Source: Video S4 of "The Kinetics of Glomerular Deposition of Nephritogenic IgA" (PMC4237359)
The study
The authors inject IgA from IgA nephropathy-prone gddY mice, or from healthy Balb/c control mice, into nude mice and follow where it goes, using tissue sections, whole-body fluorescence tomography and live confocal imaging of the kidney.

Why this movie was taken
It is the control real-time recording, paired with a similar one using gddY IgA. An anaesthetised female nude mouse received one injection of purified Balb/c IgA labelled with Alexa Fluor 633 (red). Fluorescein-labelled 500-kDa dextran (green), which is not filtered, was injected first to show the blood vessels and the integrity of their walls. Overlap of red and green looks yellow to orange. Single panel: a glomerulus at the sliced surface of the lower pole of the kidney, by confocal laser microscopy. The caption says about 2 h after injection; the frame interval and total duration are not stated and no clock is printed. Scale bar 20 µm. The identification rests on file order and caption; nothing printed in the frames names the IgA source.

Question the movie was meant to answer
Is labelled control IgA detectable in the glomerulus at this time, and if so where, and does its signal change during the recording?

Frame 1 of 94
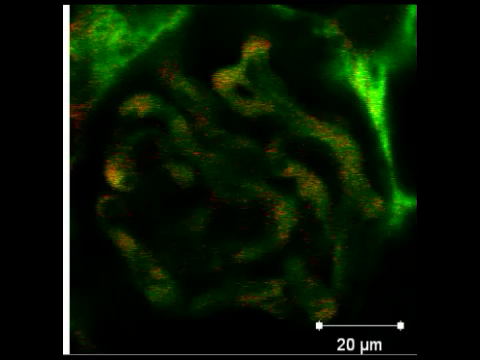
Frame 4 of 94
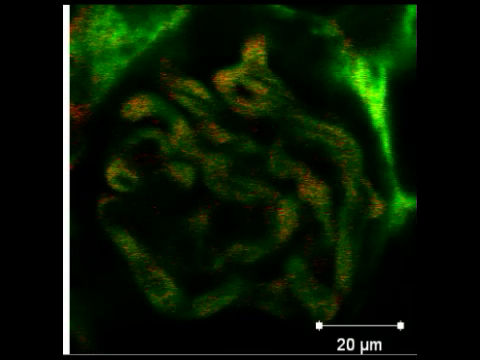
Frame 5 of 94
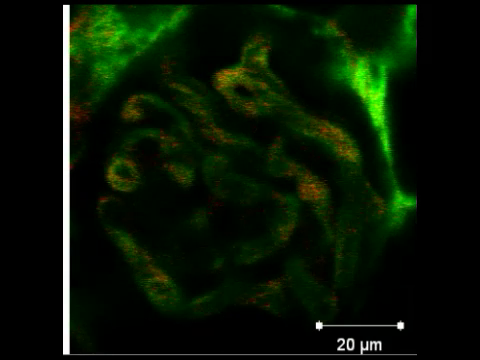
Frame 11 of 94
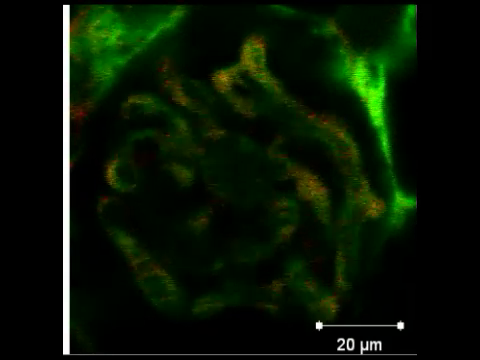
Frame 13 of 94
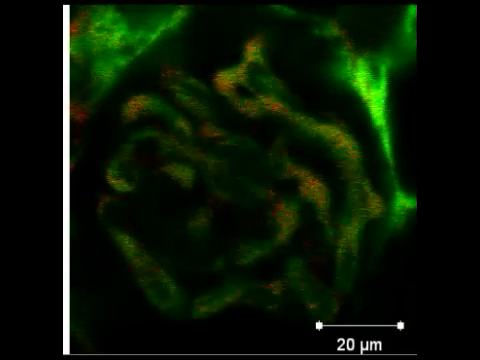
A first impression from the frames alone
Further dextran-poor IgA-channel specks between the capillaries, beyond the two fixed sites in the notes. Seen: small IgA-channel specks recur at about the same dark intercapillary places. Above the dark centre they appear for example in frames 28, 35, 70 and 75. Between the inner loop and the descending limb they appear for example in frames 1, 4, 24, 35, 64 and 72. They carry almost no dextran, while Bowman's space, equally dark, shows far fewer. Established: no basement membrane separates mesangium from endothelium, so plasma proteins can enter it. Inference: with the gap beside the small peripheral loop, these may form a sparse mesangial pattern of control IgA. Red cells carrying IgA, autofluorescence, or dim out-of-plane plasma seen better in far red than in green could look the same.

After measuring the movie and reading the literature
Fixed control-antibody-channel patches between kidney capillaries
In one glomerulus of a mouse given harmless control IgA, the antibody channel shows four small fixed patches between the filtering capillaries where the blood marker is sparse, but nothing in the movies proves that they are the injected antibody or that they lie in the supporting tissue (mesangium).

A glomerulus is a ball of capillaries held together by mesangium. The question is whether control IgA, supposedly harmless, gets into that supporting tissue, where 500-kDa dextran is sparse. The decisive controls cannot be run here: no uninjected mouse, no inert labelled protein and no mesangial stain exist among the movies. The only other control-IgA movie shows no such site in the tuft, though it is a poor test.

The specks are real and steadier than the first reader thought. Averaged over 94 frames, red in the dark intercapillary space gathers in four places: the already-noted gap beside the small loop, one above and left of the dark centre, and two between the inner loop and the descending limb. Each covers about 9-21 square micrometres and exceeds the brightest Bowman's-space frame mean in 94 of 94 frames. Changing the cut-offs returns the same places, although (306,238) drops below size at the strictest. Halves of the movie agree (r=0.955). Bowman's space, equally dark in green, has mean red 0.02 against 0.80 and no specks. Most of the dark tuft, including the dark centre, is not red either.

They are not plasma flowing in the focal plane. Patches in lumens, matched for red brightness, follow neighbouring lumens at median 0.66, and none of 60 is as weak as the four sites (0.00-0.25). But 36% of 22 dim vessel-edge patches are, so dim plasma from above or below is not excluded. Against it, a valley without red flanks two of the sites. Red cells would not stay put.

The best reading is a little labelled IgA held in mesangium, at about 45%. One gddY recording has three similar sites, in 36 of 36 frames. Fig 1a shows faint patchy control signal, and Fig 2 kidney curves meet at 2 h; both are other methods. Against it, the field holds a fixed, strongly red tubule, and the patches are few, dim and do not grow. Autofluorescence, a resident cell and non-specific trapping in a sliced kidney remain open.

The paper says mesangial accumulation occurred with gddY but not Balb/c IgA and that controls gave no clear signal. What is seen here is narrower than a contradiction: four fixed red-channel patches in one control glomerulus identified by its caption. Entry of macromolecules into mesangium is known; the nearest paper found no mesangial deposits with uncomplexed IgA after perfusion. This is a modest new case of a known process, cause unproven.

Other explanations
1. Signal not due to injected IgA: autofluorescence or a resident or trapped cell, about 25%. FOR: fixed, dim, no trend, red tubule nearby, similar sites with both IgAs. AGAINST: sites of 9-21 µm2 look diffuse; far-red autofluorescence is usually low (established knowledge). Untested: needs an uninjected mouse.
2. Out-of-plane or slow, dim plasma seen better in far red, about 14% (raised after). FOR: 36% of 22 dim vessel-edge patches couple as weakly to neighbouring lumens as the sites; (212,203) adjoins a capillary stub; upper confidence limits reach 0.45. AGAINST: all four sites are at the weak end together; red valleys flank (306,238) and (316,265); sites are redder relative to green than the vessel rims.
3. Labelled protein or freed dye taken up by a podocyte or other cell, or trapped non-specifically in a sliced kidney, about 13%. FOR: (146,156) lies near the tuft edge; the kidney was sliced. AGAINST: nothing specific. Untested.
4. Noise, channel shift or compression bleed, about 2%: Bowman's space clean at matched green, offset 0.05 px, halves correlate 0.955.
5. Red cells carrying IgA, about 1%: fixed for 94 frames.
Separate caution: a wrongly labelled movie would make this the gddY deposition the paper describes. S4 lumens are redder (R/G 0.54) than S3 (0.40) at unknown gains. Cannot be tested here.

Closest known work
Nearest, opened: PMC9395370 (passages; same group): nude mice given human IgA; mesangial deposits at 2 h only with Gd-IgA1-IgG complexes, not with uncomplexed Gd-IgA1; normal IgA was a control. Same host and question, opposite answer for uncomplexed IgA, but by immunofluorescence after saline perfusion. What is left as new: fixed, dextran-poor red-channel sites in a live control glomerulus, 4 in one tuft, cause unproven.
PMC4237359 (source, opened): same movie; reports mesangial IgA for gddY only.
PMC8825785 (opened, passages): mesangial cells clear macromolecules entering from the endothelial layer; general principle known, no IgA imaging.
PMC7422806 (opened, passages): cites nanoparticle accumulation in mouse mesangium; different cargo.
PMC13399516 (opened, passages): models macromolecule flux through mesangium, cites an earlier model with IgA-sized solutes; no imaging.
PMC2365790 (search opening only, not opened): human mesangial cells bind IgA in culture.
Eight searches found no live imaging of this with normal IgA.

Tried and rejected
Random noise: rejected by Bowman's space and split-half maps. Green-dependent bleed: matched-green bins. Channel shift: 0.05 px. Choice of cut-off: six pairs return only these sites. Flowing plasma in the focal plane: rejected, 0 of 60 lumen patches couple as weakly; dim out-of-plane plasma: NOT rejected, 36% of 22 dim edge patches do. The earlier own-green comparison was dropped as unequal. A red site at (275,285) was dropped because its dextran is high. Five weaker hot sites were dropped as small and mostly beside lumens. A gddY versus Balb/c intensity comparison was not made, because gains are unknown.

